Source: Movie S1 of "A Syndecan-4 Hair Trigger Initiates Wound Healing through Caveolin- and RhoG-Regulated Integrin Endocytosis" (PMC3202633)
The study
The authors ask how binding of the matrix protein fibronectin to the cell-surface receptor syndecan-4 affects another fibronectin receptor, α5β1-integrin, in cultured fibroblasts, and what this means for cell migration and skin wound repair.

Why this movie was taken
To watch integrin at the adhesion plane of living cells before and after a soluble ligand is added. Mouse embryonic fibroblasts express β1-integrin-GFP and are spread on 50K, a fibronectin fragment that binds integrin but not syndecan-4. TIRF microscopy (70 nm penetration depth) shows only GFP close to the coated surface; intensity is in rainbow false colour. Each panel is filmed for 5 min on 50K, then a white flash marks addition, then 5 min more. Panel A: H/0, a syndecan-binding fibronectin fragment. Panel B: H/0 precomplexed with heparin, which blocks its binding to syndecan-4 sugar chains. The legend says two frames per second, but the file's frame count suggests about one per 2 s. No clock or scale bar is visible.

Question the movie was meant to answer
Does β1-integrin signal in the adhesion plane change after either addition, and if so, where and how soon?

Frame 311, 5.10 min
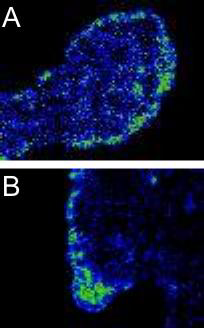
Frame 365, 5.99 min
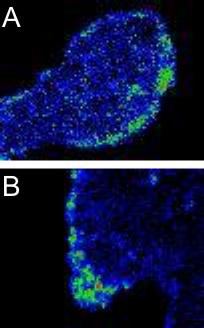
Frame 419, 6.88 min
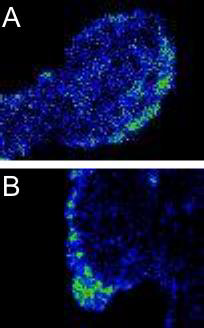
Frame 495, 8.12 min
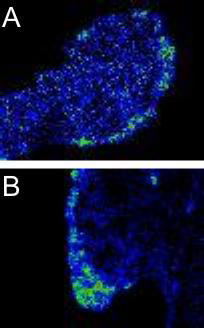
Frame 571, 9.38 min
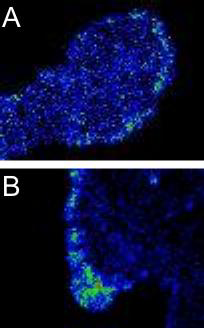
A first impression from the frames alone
Clustered β1-integrin first holds or gains after H/0, then falls: a possible two-phase response. Seen: from the first frames after the flash to about 7.4 min the lower distal rim is stronger and broader than on 50K, and then it thins for the rest of the movie. A lag of about 2.3 min with a preceding gain is not what simple ligand-triggered removal predicts. Established: in earlier fibroblast work syndecan-4 engagement activates PKCα and Rac1 and promotes focal adhesion formation. Inference: H/0 may first reinforce distal contacts and release them later. Caution: focus softens until about 7.5 min, which broadens the band and could create part of the first phase.

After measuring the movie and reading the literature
Two-step integrin response coincides with recording breaks
In the one cell filmed, an edge looks brighter after the fibronectin fragment is added and dimmer 2.5 minutes later, but both changes are jumps at the addition gap and at a sudden refocus, so this movie cannot show that integrin is first gained and then lost.

The question was whether β1-integrin at a fibroblast's distal edge first strengthens after the syndecan-binding fragment H/0 and then leaves. What cannot be tested comes first: there are no timestamps or focus records, no syndecan-4-null cell, and the gain itself was not filmed.

In this one cell the appearance is real. The lower distal rim rises from 775±41 on 50K to 1767±54 just after the flash, or 1.46-fold without subtraction. Blur does not make this: the first images are as sharp as before, and the gain survives equal blurring. With fixed boxes it is only just beyond fluctuation on 50K, and the whole-panel signal does not change beyond baseline.

The timing fails. The gain is complete in the first image after the blank, with the rim moved about 5 pixels inward. The signal stays flat to frame 457 and more than halves by 459, exactly as the image turns sharp. The rim step there is the largest in the panel, though the whole-panel step is not. Right after it the rim is at its 50K level, then declines. The decline agrees with the paper; the 2.3 min lag cannot be read as a biological delay. An operator refocus, perhaps after a pause, is inference.

The second responsive cell (S2 panel A) shows no gain beyond its own 50K range. It does hold for about 50 s, which counts partly for the first reader, but that hold also ends in a step (x0.77) as the image sharpens. Whole-panel flash steps exceed baseline in 3 of 5 panels, in both directions, including a 29% fall in the heparin control. One non-responding cell has a sharpening drop without any addition.

Against a purely optical account, the loss at 459 is local to the lower right rim, and blurring explains only part of the image change. Real loss during a pause, or a change in edge height, must add to it.

The paper reports loss within 1 min and plots only rates; Fig 2F shows the brighter rim without comment; its biphasic response is loss then return over 90 min. Supplementary figures show no TIRF. The nearest other opened paper, PMC10460904, shows early syndecan-4-linked strengthening in a different assay. Nothing new is established; focus-locked, time-stamped filming through the addition would settle it.

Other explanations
1. Early reinforcement then release (first reader), about 12%. For: gain survives blur matching in 1 of 1 cell; S2A also holds before it falls. Against: onset unfilmed; end coincides with sharpening in 2 of 2 responsive cells; S2A's first 5 images are only 1.09 of its 50K mean, inside its own maximum of 1.11.
2. The edge shifts or flattens during liquid addition, piling the rim near the glass; about 30% as a contributor to the gain, within the best explanation. For: 5-px inward shift; S1B's corner changes shape too. Untested: no heparin-control cell with the same geometry.
3. Defocus blur alone makes the gain, about 5%: against, checks.
4. Colour-table or compression artefact, about 3%: against, green, luma and decoded values agree.
5. Lateral change of TIRF illumination, about 10%. For: at the flash left neck x0.84, centre 0.95, upper right 1.25, right patch 1.56. Against: upper right barely changes at 459.

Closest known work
Nearest: PMC3202633 (opened), the source paper: same cell and ligand; reports loss within 1 min, not gain then loss, and cites earlier syndecan-4 reinforcement of focal adhesions.
PMC10460904 (opened, passages): adhesion to fibrillar fibronectin strengthens within seconds via α5β1 and syndecan-4; different in assay (adhesion force at first contact, not integrin-GFP in spread cells) and no later release.
PMC3605578 (opened, passages): syndecan-4 phosphorylation controls integrin recycling; TIRF of GFP-vinculin over 2 h.
PMC4505459 (opened, passages): H/0 on 50K-spread fibroblasts, Rac1 redistribution.
Bass et al. 2007, cited by the source: not read; PMC2064527, tried from memory, is not in the collection.
Left as new: nothing established; only an untested idea that distal rim signal rises before it falls.

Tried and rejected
My earlier claims withdrawn after the null test: flash steps in all five cells (3 of 5 exceed their own 50K range); a special whole-panel fall at 459 (0.85 is within range; the 22% single-image figure is flicker-prone); S2A falling without a hold (it holds about 50 s). High-threshold mask unstable, replaced. Blur alone and colour coding rejected for the gain. Peak height not used for timing because defocus lowers it. S2B rim integral not interpreted: interior-subtracted value goes negative. One-step bleaching not expected.

